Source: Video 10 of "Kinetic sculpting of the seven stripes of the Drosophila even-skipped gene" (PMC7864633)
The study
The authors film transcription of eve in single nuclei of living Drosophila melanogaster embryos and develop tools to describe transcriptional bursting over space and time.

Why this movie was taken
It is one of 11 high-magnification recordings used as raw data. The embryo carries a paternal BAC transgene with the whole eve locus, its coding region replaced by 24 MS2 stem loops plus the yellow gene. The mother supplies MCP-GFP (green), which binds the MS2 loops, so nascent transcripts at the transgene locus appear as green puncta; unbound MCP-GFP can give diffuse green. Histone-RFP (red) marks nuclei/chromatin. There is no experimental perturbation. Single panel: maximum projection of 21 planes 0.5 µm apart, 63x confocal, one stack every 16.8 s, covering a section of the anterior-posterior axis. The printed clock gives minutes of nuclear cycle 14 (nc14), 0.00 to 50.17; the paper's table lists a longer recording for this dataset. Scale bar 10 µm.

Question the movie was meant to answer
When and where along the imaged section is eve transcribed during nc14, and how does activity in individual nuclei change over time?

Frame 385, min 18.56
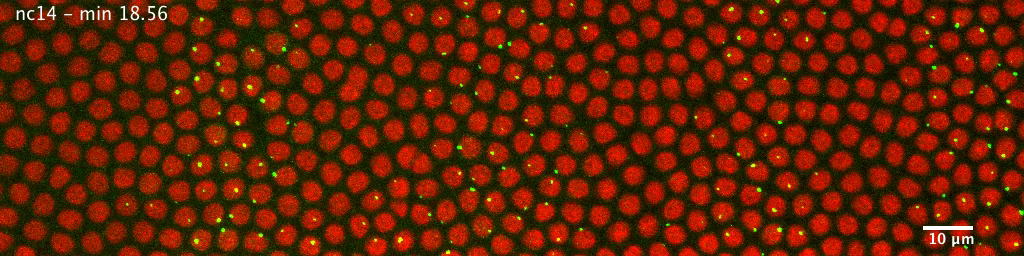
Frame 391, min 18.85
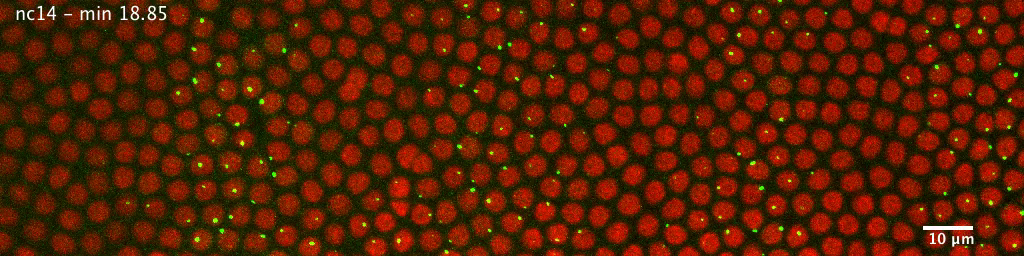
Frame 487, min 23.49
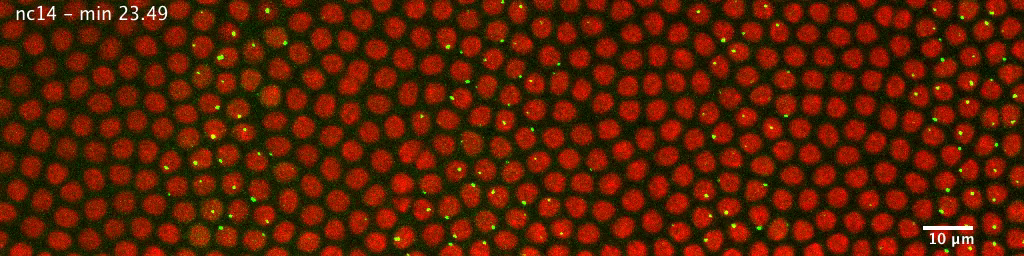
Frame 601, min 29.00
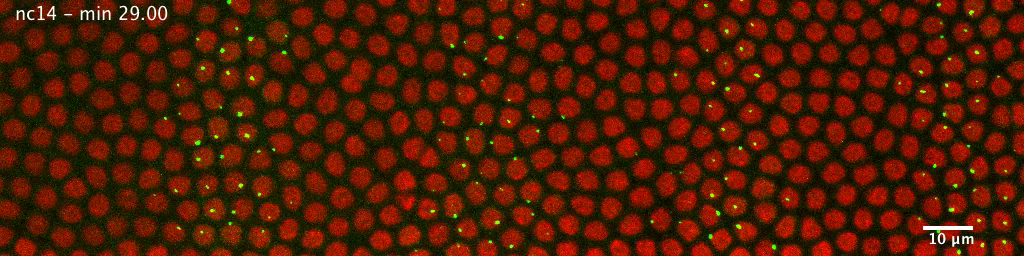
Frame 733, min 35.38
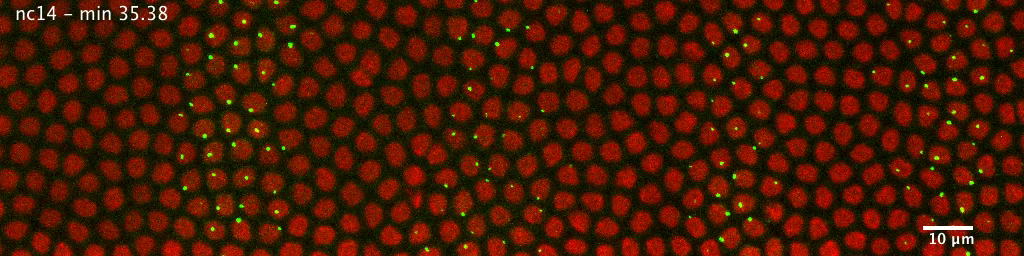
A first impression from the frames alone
Diffuse nuclear MCP-GFP outlasts the active locus by minutes in the same nucleus. Seen: one posterior stripe 1 nucleus loses its punctum by 23.49 min, yet its interior stays visibly richer in diffuse MCP-GFP than posterior neighbours through about 27-28 min. An adjoining paused nucleus shows a weaker version. This ties the stripe 1 haze to individual nuclei that recently transcribed, rather than to out-of-focus puncta. Inference: finished MS2 transcripts coated with MCP-GFP may linger before export or decay, leaving a readable record of recent output. Slow loss of imported MCP-GFP, or a locus still active below detection, could also contribute.

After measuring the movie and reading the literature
Nuclei keep a fading glow after transcription stops
In most fly-embryo nuclei where a tagged gene fell silent, the nucleus stayed slightly brighter for several minutes, more so if it had just made more RNA, as if finished copies were leaving slowly; which molecule glows was not tested.

Two limits come first. No RNA staining or raw 3D stack was available, so the glowing molecule is inferred; and the glow is not universal.

The movie was made to watch bright green puncta, each marking an eve transgene locus making RNA. The first reader noticed a stripe 1 nucleus that lost its punctum yet stayed greener than its neighbours. It is there. The punctum is undetected in sampled frames from 23.5 to 29.0 min, while the masked interior reaches 13 grey levels above its surround and is still 6.6 above at 27 min; a silent posterior neighbour stays below its surround.

It is not one odd nucleus. Measured against silent nuclei, glow in the first 3 min after a sustained shut-off exceeded their 95th percentile in 59 of 81 events, in 48 of 64 in Video 11 and in 17 of 32 in Video 2. It then halved in about 5, 6 and 3 min. The exceptions are informative: nuclei that had made more RNA glowed in 34 of 37, 29 of 30 and 12 of 16 events, those that had made less in 25 of 44, 19 of 34 and 5 of 16. Glow followed the nucleus's own punctum of about 6 min earlier better than its present one in 153 of 162, 127 of 129 and 53 of 59 nuclei. Neighbours' history added almost nothing once its own was known. The excess fills the nucleus evenly, unlike a faint or defocused spot.

The converse was unexpected. As a locus switches on, its nucleus dims in 148 of 171, 98 of 126 and 45 of 52 windows, against 51-54% of silent windows; these windows overlap and come from 61, 49 and 20 nuclei. A sham-mask control supported it in two movies. Nascent RNA drawing MCP-GFP from the nuclear pool would explain this; that is inference.

The best reading is that released transcripts keep MCP-GFP in the nucleus until exported or destroyed, about 75% likely. The loops sit at the 5' end and transit takes about 140 s, which fits a delay. Graininess fits particles but could mislead in compressed projections. Slowly leaving free MCP-GFP is the main rival.

The source text and figures read treat puncta only. That mRNA spends minutes in the nucleus is already known from bulk fly cells (PMC5557608), so the biology is ordinary. What may be new is the link, in three eve movies, between one nucleus's glow and its own recent output.

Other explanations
1. Free MCP-GFP imported while RNA was present and leaving slowly afterwards: about 13%. For: same outline and plausible decay. Against: dimming within 1-2 min of onset suggests fast redistribution, and graininess; neither is decisive. Contribution as a minor component is quite possible.
2. Locus still active below detection: about 5% as sole cause. For: detection has a finite threshold. Against: it would be a spot; the excess is flat across the nucleus and rises while the punctum falls.
3. Out-of-focus puncta or punctum bleed: about 3%. Against: glow continues with no punctum, within-nucleus correlation at lag 0 is -0.30 and -0.32, and it survives an 8 px mask with no local annulus.
4. Stripe-wide focus, depth, display or red bleed-through: about 2%. Against: each frame was referenced to silent nuclei with position and red contrast fitted; glow exceeded nearby silent nuclei in 69 of 77 events. Yet glowing nuclei were also about 10% redder than silent ones, so a small part could be red or depth related where red was not fitted.
5. RNA fragments that keep the stem loops: about 2% as sole cause by judgement; not tested.

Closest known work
Nearest opened: PMC5557608 (passages), genome-wide nuclear-cytoplasmic mRNA dynamics in Drosophila Kc167 cells by metabolic labelling; it also cites nuclear retention of 8.6 min in mouse tissue and 40-60 min in human cells. Same: mRNA stays in the nucleus for minutes. Different: bulk cultured cells, not an embryo nucleus tied to the recent output of one locus. What is left as new is only that nucleus-by-nucleus link in this reporter, plus the onset dip.
PMC7982776 (opened, passages), MS2 protocol for the Drosophila embryo: treats background as unbound MCP-GFP and advises measuring it away from nuclei with active transcription. No glow kinetics in the passages read.
PMC7864633 (opened): the same movies; puncta only.
Abstract or opening seen, not opened: PMC11611909 (nuclear retention rate-limiting in mouse stem cells), PMC13571416 and PMC10936773 (MS2-labelled mRNA seen in pig cells and C. elegans).
Leads not checked: Garcia et al. 2013 and Lammers et al. 2020, which may discuss MCP-GFP background.

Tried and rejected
AGAINST OR LIMITING THE READING: 22 of 81, 16 of 64 and 15 of 32 shut-offs were not above the silent range at 0-3 min; 14 of 76, 17 of 62 and 5 of 32 did not decline; glow was below or equal to nearby silent nuclei in 8 of 77, 7 of 63 and 5 of 25. Video 2 is weaker (own R2 0.35; only 12 of 32 at 3-6 min) and its tracks are short. Neighbours alone still predict 34% and 47% in the first two movies, as stripe-mates share history; only the joint fit separates them. Part of the excess lies outside the nucleus in the main movie (about +1 at 14-16 px), but not in Video 11 (-1.2). Glowing nuclei were about 10% redder.
The paired onset test with fixed sham mask was run in two movies, not Video 2. The mean dip is -1.25, -0.75 and -0.91.
Kernel decay constants of 12-20 min touch the grid edge and exceed the shut-off half-falls; not relied on. Conditioning on 6 silent minutes may bias decay.
Checks gave no output (slow filter); a check ran out of memory. Absolute RNA numbers not attempted.

